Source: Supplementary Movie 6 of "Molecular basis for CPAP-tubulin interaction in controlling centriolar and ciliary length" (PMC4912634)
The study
CPAP binds tubulin through its PN2-3 domain. The authors examine how the two bind, then express CPAP variants with point mutations in this domain in human cells and flies, and look at centrioles and cilia.

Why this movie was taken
It is part of a live-imaging comparison of wild-type CPAP-GFP and the mutant CPAP EE343RR-GFP, in which two glutamates in the N-terminal part of PN2-3 (E343 and E344) are replaced by arginines. This movie shows the mutant, in human RPE1 cells stably expressing it; the wild type is in other movies. Single panel, greyscale: the signal is GFP-tagged CPAP EE343RR. White squares highlight the centrioles carrying it; other bright spots are not identified. The movie starts with an interphase cell. Time-lapse fluorescence microscopy, 40x water objective, one frame every 5 min; the printed clock (hr:min) runs from 00:00 to 07:25. Scale bar 5 µm.

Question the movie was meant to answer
In living cells expressing this CPAP variant, do the size, shape, number or position of the marked centrioles change over time, and if so, when and how fast?

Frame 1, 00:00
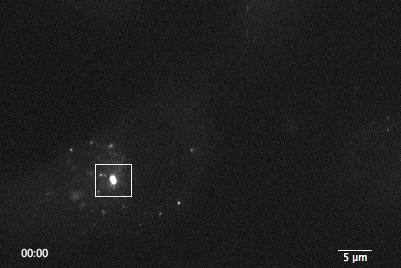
The system is the centrosome of a human RPE1 cell, where centrioles, short barrels of stable microtubules, organise microtubules and can template a cilium. An interphase cell normally carries one pair, and each parent builds a new centriole beside it from S phase onward, which lengthens through G2 and separates into daughter cells after mitosis. CPAP helps control that lengthening. Its PN2-3 domain holds tubulin, and work on this domain indicates that its N-terminal part covers a surface of β-tubulin used in polymerisation. Swapping two acidic glutamates for basic arginines should loosen that cover, so the experiment asks whether tubulin delivery, and thus centriole growth, loses its restraint.

At the start, the interphase cell has concentrated the mutant CPAP at one compact site, so the mutation does not prevent centrosomal recruitment. The marked focus is slightly oval, roughly 1 by 1.5 µm, with no long extension. A centriole is only about 0.5 µm long, so this saturated, blurred spot probably contains a close pair, but neither their number nor their lengths can be read. Dimmer puncta scattered around it may be centriolar satellites or small CPAP assemblies; GFP alone cannot tell. The cell outline and nucleus are unlabelled.

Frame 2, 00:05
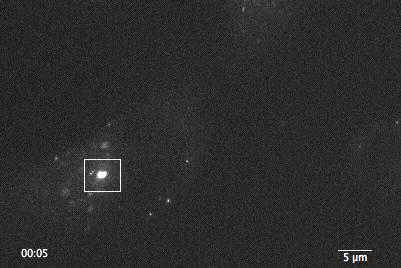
The centrosome keeps its mutant CPAP concentrated at one site, but the axis of that site has turned. The oval focus is still about 1 by 1.5 µm, with its long axis now nearly perpendicular to its earlier direction, so this is reorientation without clear elongation. If the spot holds a close pair, its centrioles have probably swung around each other or tumbled together, pushed by the microtubules and motors that anchor the centrosome. A tilt through the focal plane could give a similar change.

The focus also moved nearly 2 µm, but most surrounding puncta moved a similar distance the same way, so the whole cell or the stage shifted rather than the centrosome travelling through the cytoplasm. The faint puncta beside the focus stayed on the same side, which suggests that the turn was local. Centrioles normally lengthen over hours, so five minutes cannot test whether the mutation has released their growth.

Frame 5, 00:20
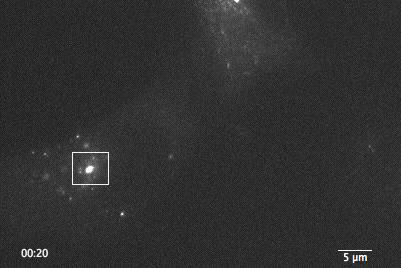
The centrosome most likely holds two closely apposed CPAP-bearing bodies that keep turning as a unit, without measurable growth. At 00:10 a notch divides the focus into two lobes, which strengthens the case for a close pair. They could be two centrioles or two centriole clusters, so the lobes do not give a count. By 00:15 the notch has blurred and the axis has tilted, and by 00:20 the focus is still about 1.5 µm long, consistent with rotation or a tilt through focus.

The centrosome shifts about 2 µm, but nearby puncta shift the same way, suggesting movement of the cell. Two peripheral puncta move more than this and draw closer, then only one bright punctum remains. They may be CPAP assemblies carried along microtubules that merged, though one could have left focus.

A neighbouring cell with diffuse cytoplasmic CPAP advances several micrometres, consistent with RPE1 migration. The very bright spot entering with it may be its centrosome, but it is not marked.

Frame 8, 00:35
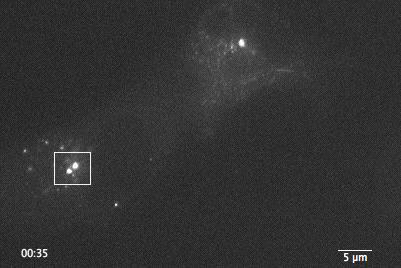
The centrosome now resolves into two CPAP-bearing bodies, confirming the close pair inferred earlier. The oval stretches with a notch by 00:25, and the lobes look slightly closer at 00:30. By 00:35 a dark gap separates two compact foci about 1.2-1.3 µm centre to centre. A newborn centriole engaged with its parent sits much closer, so these are probably two parent centrioles on a flexible linker, each possibly carrying an unresolved younger one. Microtubules and motors may be pulling them apart, although a tilt bringing their axis into the focal plane could also open the gap. Neither focus has lengthened, so this is separation rather than growth, unless CPAP marks only the two ends of one long centriole.

In the neighbouring cell, the unmarked bright spot moves about 6 µm as the cell advances. Puncta cluster around that spot, as satellites do around a centrosome. Thin, short-lived streaks in its cytoplasm may be CPAP along microtubules or puncta moving during exposure.

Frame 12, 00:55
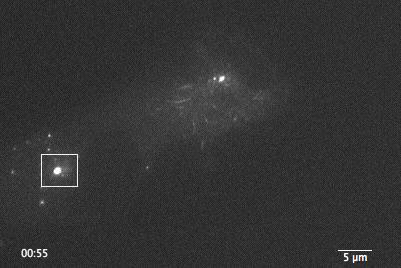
The marked centrosome closes its gap again, so its two CPAP-bearing bodies did not begin a lasting separation. They touch by 00:40, blur into one oval at 00:45, and at 00:55 form a compact spot about 1 µm across. A loose linker would let parent centrioles part and come back; equally, the pair may have turned end-on to us. My earlier "separation" is better read as a transient opening or tilt. Neither reading requires growth.

A peripheral CPAP punctum, if it is the same one throughout, travels about 11 µm around this centrosome by 00:45, then nearly stops, as if a motor carried it along microtubules.

The neighbouring cell's centrosome advances another 6 µm and resolves at 00:50 into two unequal bodies about 1.7 µm apart, then 1.1 µm at 00:55. Its cytoplasmic streaks, some curved and 2-3 µm long, change place every frame. Their curvature favours CPAP on microtubule segments, though fast-moving particles could also draw them.

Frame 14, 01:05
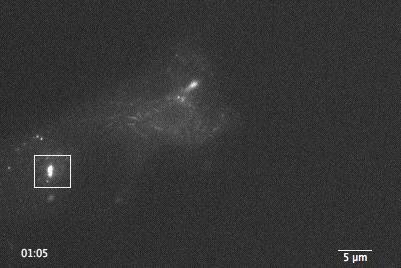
The marked centrosome keeps its two CPAP-bearing bodies together and reopens without parting: two touching lobes reappear at 01:00, then merge into a narrow focus about 0.7 by 1.8 µm with a new axis at 01:05. This favours a loosely held pair that tumbles and comes in and out of line with the focal plane. The focus is slightly longer than before, but one frame cannot distinguish growth from two bodies lying end to end.

The neighbouring cell's centrosome advances about 4 µm. It is compact at 01:00, but at 01:05 its CPAP forms a tapering rod about 2.5 µm long, with two fainter puncta beyond its tip. Centrioles do not normally grow this far in five minutes, so a pre-existing long structure, perhaps an over-elongated centriole, may have tipped into view. Motion or defocus smear is the alternative, although the nearby puncta stay sharp. Curved streaks persist around an oval zone, possibly the nucleus, consistent with CPAP on perinuclear microtubules.

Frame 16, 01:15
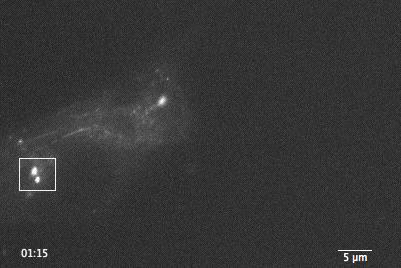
The marked centrosome opens again into two CPAP-bearing bodies, adding weight to a loosely tethered pair. At 01:10 they sit at an angle, the second narrowed toward one side, perhaps by overlap with a faint punctum nearby. By 01:15 they are two compact foci about 1.4 µm apart on a different axis. The longer focus at 01:05 is therefore better explained by end-to-end alignment than by growth.

In the neighbouring cell, the centrosome travels about 5 µm and keeps its tapering CPAP tail, still obvious at 01:10 and fainter beside a rounder head at 01:15. Movement near 0.5 µm per minute is too slow to smear one exposure over 2 µm, so my motion-smear alternative weakens. An over-elongated centriole remains possible, as do CPAP-coated microtubules or lined-up satellites.

Cytoplasmic CPAP now traces a gently curved fibre about 5 µm long, stronger evidence for decorated microtubules, probably a bundle, than short streaks gave.

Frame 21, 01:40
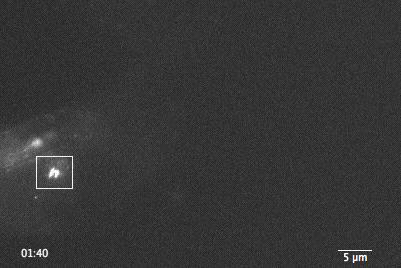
The marked centrosome has brought its two CPAP-bearing bodies from end-to-end to side-by-side, so the pair is reorganising rather than splitting. The gap closes at 01:20, the lobes form a column about 2 µm long by 01:25, and a tapered mass at 01:30 broadens by 01:40 into two nearly parallel rods, each about 1.2 µm long and touching near one end. A flexible linker would allow this pivoting. Blur and saturation mean that rods of this length are only a hint of over-elongation: whole wild-type centrosomes in the comparison movies span about 1-1.8 µm. Unresolved parent-daughter pairs or CPAP beyond the centriole walls could also give this length.

The neighbouring cell migrates on past the marked centrosome along its earlier heading and speeds up: its centrosome covers about 19 µm in 25 minutes, roughly twice its earlier pace, and its diffuse CPAP leaves with it. The marked centrosome shifts only about 2.5 µm the opposite way, excluding stage drift. The neighbour's CPAP tail points ahead of its centrosome at 01:20 but behind it at 01:35, which favours CPAP on centrosomal microtubules over one over-elongated centriole.

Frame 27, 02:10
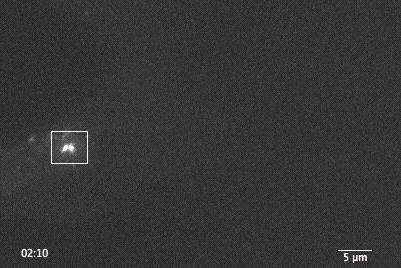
The marked centrosome keeps pivoting its two CPAP-bearing bodies about a shared end, as expected if a linker joins the proximal ends of two parent centrioles. The side-by-side rods overlap by 01:45, form one tapered shape about 2 µm long at 01:50, then splay into a V by 02:00, each arm about 1.2-1.3 µm from the shared base. At 02:10 each body still reaches about 1.1-1.3 µm, so the pair has turned without a measurable change in length. The longer shape at 01:50 was probably the two bodies overlapping partly end to end. Blur and unresolved daughters still inflate these lengths, and growth during this interval is not shown.

A small CPAP punctum, if it is the same one, closes from about 4.5 to 2 µm from this centrosome by 02:00, compatible with dynein-driven satellite transport.

The neighbouring cell continues on its way; its centrosome leaves the field after 01:50, trailing a fibre that again suggests CPAP on microtubules.

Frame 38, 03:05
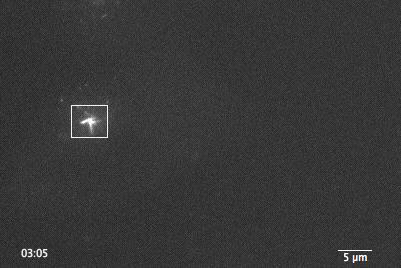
The marked centrosome now shows at least three CPAP-bearing arms meeting at a hub, so my count of two bodies was too low, and the arms have begun to reach further. A third prong appears at 02:20. One bright arm extends from about 1.1 µm at 02:30 to 1.4 µm at 02:40 and 1.8 µm by 03:05, its bright partner stays near 1.5 µm, and a fainter arm points away on the opposite side. Lengths well beyond 0.5 µm, kept over several frames while the neighbour's cytoplasmic streaks changed each time, favour over-elongated centrioles. The extra arm may be a daughter attached near its parent's base, which would suit S or G2 phase, or CPAP on microtubules anchored there.

Lengthening arms are what loosened restraint on tubulin delivery would predict. About 0.3 µm of the gain came in a single five-minute step at 02:45, however, so tilting into focus probably adds to it.

The centrosome drifts about 5 µm. Small puncta around it become numerous at 02:45 and sparse by 03:05, probably satellites or CPAP assemblies passing through focus.

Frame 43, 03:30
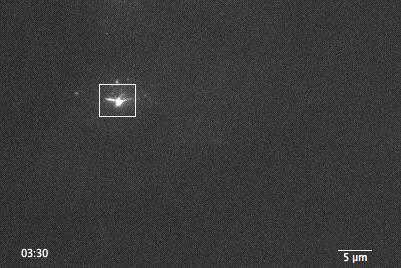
The centrosome is lengthening its CPAP-bearing arms while it swings one of them around a shared hub. The arm stood roughly perpendicular to its bright partner at 03:05, reaches an oblique angle by 03:10-03:15 and points almost opposite by 03:20. If it is the same arm throughout, it stays straight and reaches about 1.8 µm at 03:05 and 2.1-2.4 µm by 03:20-03:30, while its partner goes from about 1.5 to 1.9 µm. Gains in two arms pointing different ways are easier to explain by growth, at roughly 1 µm per hour, than by tilt, although tilt probably causes the frame-to-frame scatter of about 0.3 µm. The stiff, pivoting rod favours stable, over-elongated centrioles over CPAP on dynamic microtubules, although a stabilised microtubule bundle is not excluded.

By 03:25 the hub also bears a compact bulge to one side and a short, dim stub opposite, so four projections may be present. Two parents, each with a daughter, would explain this and suit S or G2 phase, but overlap prevents a firm count.

The centrosome moves about 5 µm while a nearby punctum moves only about 2.5 µm, suggesting some movement within the cell beyond shared drift.

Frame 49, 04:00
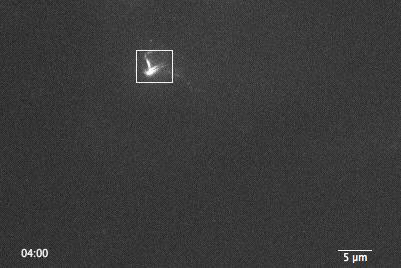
The centrosome briefly parts into two CPAP-bearing units, each carrying long arms. A gap opens across the hub at 03:50, is clear at 03:55 and has almost closed by 04:00. On one side, the long first arm and a slender arm meet at a vertex; on the other, a bright wedge runs into a second slender arm. Two parents, each with a daughter and held by a slack linker, would look like this. The longest arms measure about 2.3-2.6 µm at 03:55, the furthest reach so far and in more than one direction, which tilting into focus less easily explains than elongation.

The first arm swings from roughly opposite the others at 03:30 to almost perpendicular by 04:00, again pivoting near the hub. Its tip looks thinner and hooked from 03:55, so my stiff-rod picture may fit only its base. In other work, excess CPAP over-elongates centrioles, yet CPAP can also prevent long microtubule extensions from their distal ends (PMC11756378). Poorly restrained tubulin delivery could therefore build longer walls, thin extensions or both, and CPAP-coated cytoplasmic microtubules remain possible. A much fainter thread beyond the arms is probably such a microtubule.

The centrosome moves about 7 µm, and few puncta remain to separate its own movement from the cell's.

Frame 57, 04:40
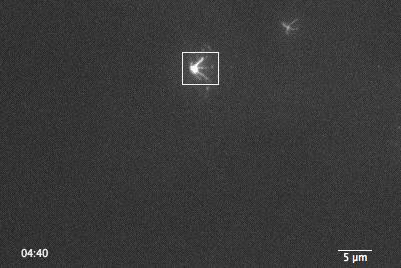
The centrosome is spreading its long CPAP-bearing arms into a fan without clearly lengthening them. The first arm and the fan's opposite edge both swing by roughly 50° in the same sense, so the assembly probably turns largely as a unit. The two slender, nearly parallel arms splay to about 40° by 04:35. The brighter arm stays about 2.2 µm long and the slender ones about 2.5-3 µm, so elongation seems to have stalled or be too slow to detect here. Persistent arms on a common base fit over-elongated centrioles or stable microtubule extensions from them. The middle arm looks beaded, perhaps from patchy CPAP. The brighter arm loses its hooked tip by 04:05, so the hook was probably a passing extension or punctum rather than centriole growth.

A second, unmarked CPAP structure enters about 15 µm away, first loop-like, then as a star with several 1.5-2 µm arms by 04:40. It is probably another cell's centrosome, suggesting that long arms are not unique to the marked one. Both centrosomes travel several micrometres the same way, so shared drift may contribute.

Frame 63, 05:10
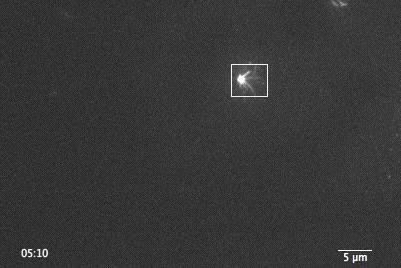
The marked centrosome holds its fan of long CPAP-bearing arms nearly fixed for 30 minutes, so the system is now maintaining these structures rather than visibly extending them. The bright arm stays about 2 µm long and the lower slender arm about 2-2.6 µm, with only small changes in the angle between them. The lower arm looks double from 04:45 to 05:00, so the hub probably carries at least four projections, some usually overlapping. Such persistence favours stable centriolar microtubules, either over-elongated centrioles or extensions from them, over ordinary cytoplasmic microtubules, which usually turn over within minutes. The middle arm is fainter, perhaps because it tilts out of focus or carries less CPAP.

The unmarked, probable second centrosome shows a V of two arms, each near 2 µm, one of them bowed into an arc at 04:45-04:55, and by 05:10 it lies partly across the field's edge. A complete centriole should not bow, so thinner microtubule extensions probably form at least part of that arm. Both centrosomes travel about 7-8 µm, largely in the same direction, but their spacing widens from about 15 to 18 µm, so drift alone cannot explain their movement. The marked hub has not split, giving no sign of mitotic centrosome separation.

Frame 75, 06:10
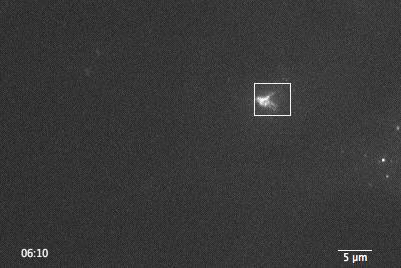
The marked centrosome is rearranging its base while its arms stop looking like a fixed fan. The three arms are still distinct at 05:20, but by 05:40 the hub has stretched along the bright arm into one tapered mass about 3 µm long. It then broadens at 06:00 and becomes irregular and dimmer at 06:10. Loosely linked bodies pivoting out of overlap could produce this, as could the assembly tilting through focus, so the stretched hub is not clear evidence of growth.

The lower arm stays about 2.5 µm long but curves from 05:50. A complete nine-triplet centriole is stiff, so bending favours thinner microtubule extensions for at least its outer part. The middle arm fades, probably through tilt or overlap. The dimmer hub may reflect defocus, bleaching or CPAP loss, and disassembly is not shown.

The other probable centrosome keeps its V-shaped arms at the field's edge until about 05:40, then passes out of view. Neither centrosome visibly splits.

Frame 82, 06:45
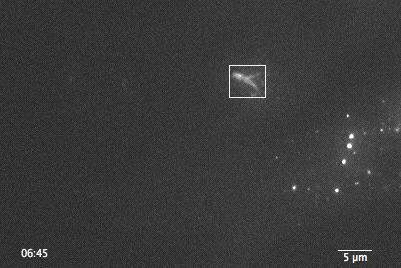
The marked centrosome resolves its crowded base into two adjoining CPAP-bearing units. At 06:10-06:20 the arms still overlap in a compact mass, but at 06:25 a notch sets a compact body apart from a multi-armed one, about 1.3 µm centre to centre. By 06:35-06:40 the two are about 1.7 µm apart and joined by a narrow bridge, with the second unit branching into arms. By 06:45 they lie almost in one line about 4.5-5 µm long and the bridge has filled in, so two units of 2-2.5 µm placed end to end give that span without growth. Loosely linked centrioles pivoting apart, or the whole assembly tilting flat, would explain so fast a change. The return of long arms argues against disassembly at 06:10, and the gentle curve at 06:45 again suits flexible microtubule extensions on centrioles. Their duller signal could reflect defocus, bleaching or CPAP loss.

The centrosome moves about 4-5 µm with its units still joined. A neighbouring cell with diffuse CPAP and bright, round puncta advances toward it; if its leading punctum is the same one, it covers about 10 µm after 06:20, consistent with migration. These puncta carry no arms, so they are probably CPAP assemblies.

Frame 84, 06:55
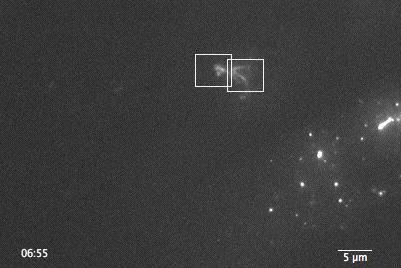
The marked centrosome parts its two CPAP-bearing units, as expected when the linker between parent centrioles loosens or dissolves. By 06:50 the bright bridge between them has thinned to a faint strand, leaving a compact, short-pronged unit on one side and a V with arms of about 2.5 µm on the other. Each is probably a parent with its daughter, supporting the four-centriole count suggested at 03:30, although over-elongated centrioles can also fragment or seed extra procentrioles (PMC5871873). The compact unit may be shorter or seen nearly end-on.

The middle of the compact unit and the V's vertex lie about 2.3 µm apart at 06:50 and 2.1 µm at 06:55, so the split has not widened further. It exceeds the 1.7 µm reached at 06:40 and could begin the separation before mitosis, but interphase linker slack remains possible. Growth is not shown.

In the approaching neighbour, two CPAP puncta join into one elongated spot, through merging or overlap. An intensely bright rod about 2.6 µm long enters behind them, probably that cell's centrosome, possibly over-elongated too.

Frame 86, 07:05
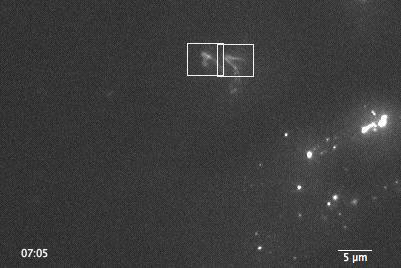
The marked centrosome is easing its two CPAP-bearing units apart, as expected if the linker between parent centrioles has slackened or is being lost. From the middle of the short-pronged unit to the vertex of the V, the distance grows from about 2.1 µm to 2.8 µm at 07:00 and 3.1 µm at 07:05, while both keep their shapes. A dim, thin arm now runs from the short-pronged unit toward the V, in the space where the two were bridged, so that unit also carries a long projection. Tilting could contribute, and so small a separation does not establish mitotic entry.

The V's arms remain about 2.5-2.8 µm long. By 07:05 the lower one bends into a faint thread that nearly reaches a dim punctum, for about 5 µm in all. Such sudden length suggests a thin microtubule extension or CPAP-coated microtubule coming into focus, rather than centriole wall growth.

The neighbour's rod advances about 2.4 µm, still near 2.6 µm long, and a second intensely bright body about 2 µm long comes into view beside it. That cell's probable centrosome therefore also holds at least two large CPAP structures.

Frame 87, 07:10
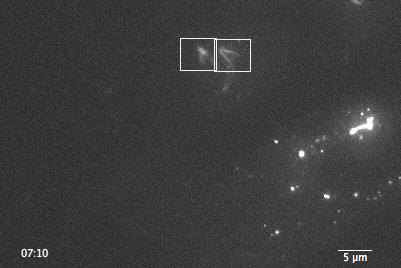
The marked centrosome holds its two CPAP-bearing units apart without widening the split: the middle of the short-pronged unit and the V's vertex stay just under 3 µm apart. Slack in the parent linker could explain the steady opening at 06:50-07:05 as well as this pause, so sustained motor-driven separation is not established. The short-pronged unit looks more compact, and the V narrows slightly with arms of about 2.3-2.5 µm, which fits tilting rather than shortening. The faint thread beyond the lower arm persists, though dimmer, so it was not a one-frame blur; a microtubule or thin extension near the focal limit remains likely.

The neighbouring cell carries its centrosome about 2 µm further. Its rod and second body now join into an L, the rod still near 2.6-2.8 µm, suggesting contact or overlap between stable structures rather than fusion. Two puncta beside them separate while two others ahead appear to pair, consistent with mobile satellites or CPAP assemblies.

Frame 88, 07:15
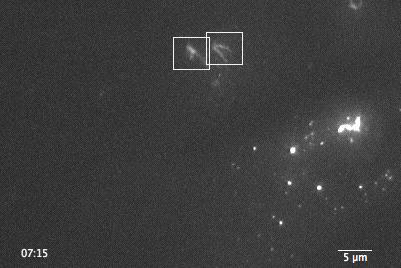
The marked centrosome lets its two CPAP-bearing units part a little further: the short-pronged unit and the V's vertex are now about 3.6 µm apart, up from 3 µm. The step is small and could include tilt, but it resumes the opening that paused at 07:10, so a slackening or dissolving parent linker remains likely. The faint arm that trails from the short-pronged unit toward the V, present since 07:00, is now easier to follow, so that unit's bright part shows only a fraction of its full length. The V's arms stay near 2.3-2.6 µm, so growth is not shown.

In the neighbouring cell, the straight CPAP rod now looks kinked and arched beside its upright partner. A complete centriole should not bend, so the rod is probably several bodies joined end to end, or has flexible microtubule extensions. This centrosome moves about 1.8 µm, but roughly 1 µm is shared with the marked centrosome and a distant punctum, so true advance is smaller. Its paired puncta round into one spot by merging or overlap.

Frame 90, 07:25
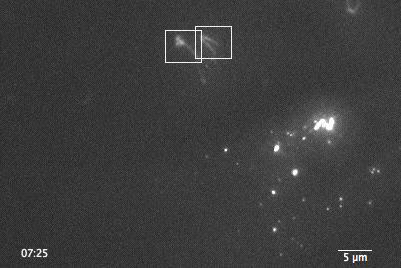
The marked centrosome ends the movie with its two CPAP-bearing units still apart but barely spreading: they sit about 3.4 µm apart at 07:20 and 3.7 µm at 07:25. The opening has slowed, so linker slack or tilt remains as plausible as linker loss before mitosis. The short-pronged unit bears a dim arm about 3 µm long, clearest now, and the V's arms stay near 2.2-2.5 µm.

The neighbour's centrosome advances about 3.8 µm and folds its kinked rod into a zigzag of roughly three segments. Jointed bodies or flexible extensions explain this better than the single stable rod I favoured at 07:10. A curved, hook-like CPAP structure also shows at the field's edge, perhaps the second centrosome that left there near 05:45; its bend again suggests flexible extensions.

Over seven hours, a compact focus became multiple arms of 2-3 µm, which lengthened mostly between about 02:10 and 03:55 and then persisted. In the wild-type comparison movies the marked centrosomes stay compact, spanning about 1-1.8 µm for over seven hours. That contrast fits unrestrained tubulin delivery in the mutant, but CPAP signal alone cannot separate centriole walls from attached microtubules.

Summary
A centrosome holds centrioles, stable microtubule barrels that normally stop growing at about 0.5 µm. CPAP's tubulin-binding domain can cap microtubule ends by covering exposed β-tubulin (PMC11756378), and the mutation should weaken that cover. At 00:00 the mutant CPAP is concentrated in one compact focus of about 1 by 1.5 µm. Until about 01:15 this focus repeatedly opens into two bodies and closes, like loosely linked parent centrioles turning. Rod-like bodies of about 1.2 µm appear from 01:40 and pivot without measurable lengthening until about 02:10. A third arm shows at 02:20 and about four projections by 03:30. Arm reach grows from about 1.2 µm at 02:10 to 2.3-2.6 µm at 03:55, then persists at 2-3 µm while the arms pivot, tilt and sometimes bend. The hub parts briefly at 03:50-03:55 and again at 06:25. From 06:50 two units, each probably a parent with its daughter, draw apart to about 3.7 µm at 07:25. Loosely restrained tubulin delivery could explain the elongation, but overlap and tilt hid some length early on. No mitosis is visible.

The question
Yes, with limits. The marked structures change size and shape: a compact focus at 00:00 and 01:05 becomes several arms by 03:30, and long arms remain at 06:45 and 07:25. Most lengthening falls between about 02:10 and 03:55, at very roughly 0.5-1 µm per hour, with tilt making this uncertain. Resolved projections rise from one or two to about four, but new centrioles are not distinguished from unfolding ones; over-elongated centrioles can also fragment or seed extra procentrioles (PMC5871873). Position changes through cell movement and drift, and the units separate from 06:50. In the two wild-type movies the marked centrosomes stay compact, spanning about 1-1.8 µm for over seven hours, whereas a second mutant movie grows long arms within about two hours of mitosis. That supports an effect of the mutation, but one or two cells of each kind, and CPAP-GFP alone, cannot prove that the arms are centriole walls.

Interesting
First, CPAP-bearing arms bend: the marked centrosome's at 05:50 and 06:45, another cell's bowed arm at 04:50, and a neighbour's rod that becomes a zigzag by 07:25. Arms in the second mutant movie also curve into arcs. Complete centrioles are stiff, so these may be incomplete microtubule extensions or jointed bodies. I am moderately confident. Expansion microscopy with acetylated tubulin, centrin and CP110, or correlative electron tomography, would distinguish them.

Second, a neighbouring cell shows curved cytoplasmic streaks that change every five minutes, clear at 01:05. Mutant CPAP may coat microtubules outside centrioles, perhaps when abundant. The wild-type movies show cytoplasmic puncta, so puncta alone do not mark the mutant. I am fairly confident that the streaks are fibres, less so about the cause. A live microtubule dye, nocodazole and wild-type expression matched in level would test it.

Third, the marked hub stays saturated until about 06:05, then dims as it opens, and its summed signal falls by roughly 40% between 06:25 and 07:25 while the arms persist. The dimming comes about two hours after lengthening stalled, so spreading of a limited CPAP pool does not readily explain the stall. CPAP loss, or the units moving out of focus, could cause it; steady bleaching fits the late onset less well, though saturation hides earlier loss. My confidence is low. Z-stacks with a bleaching control and photobleaching recovery would help.

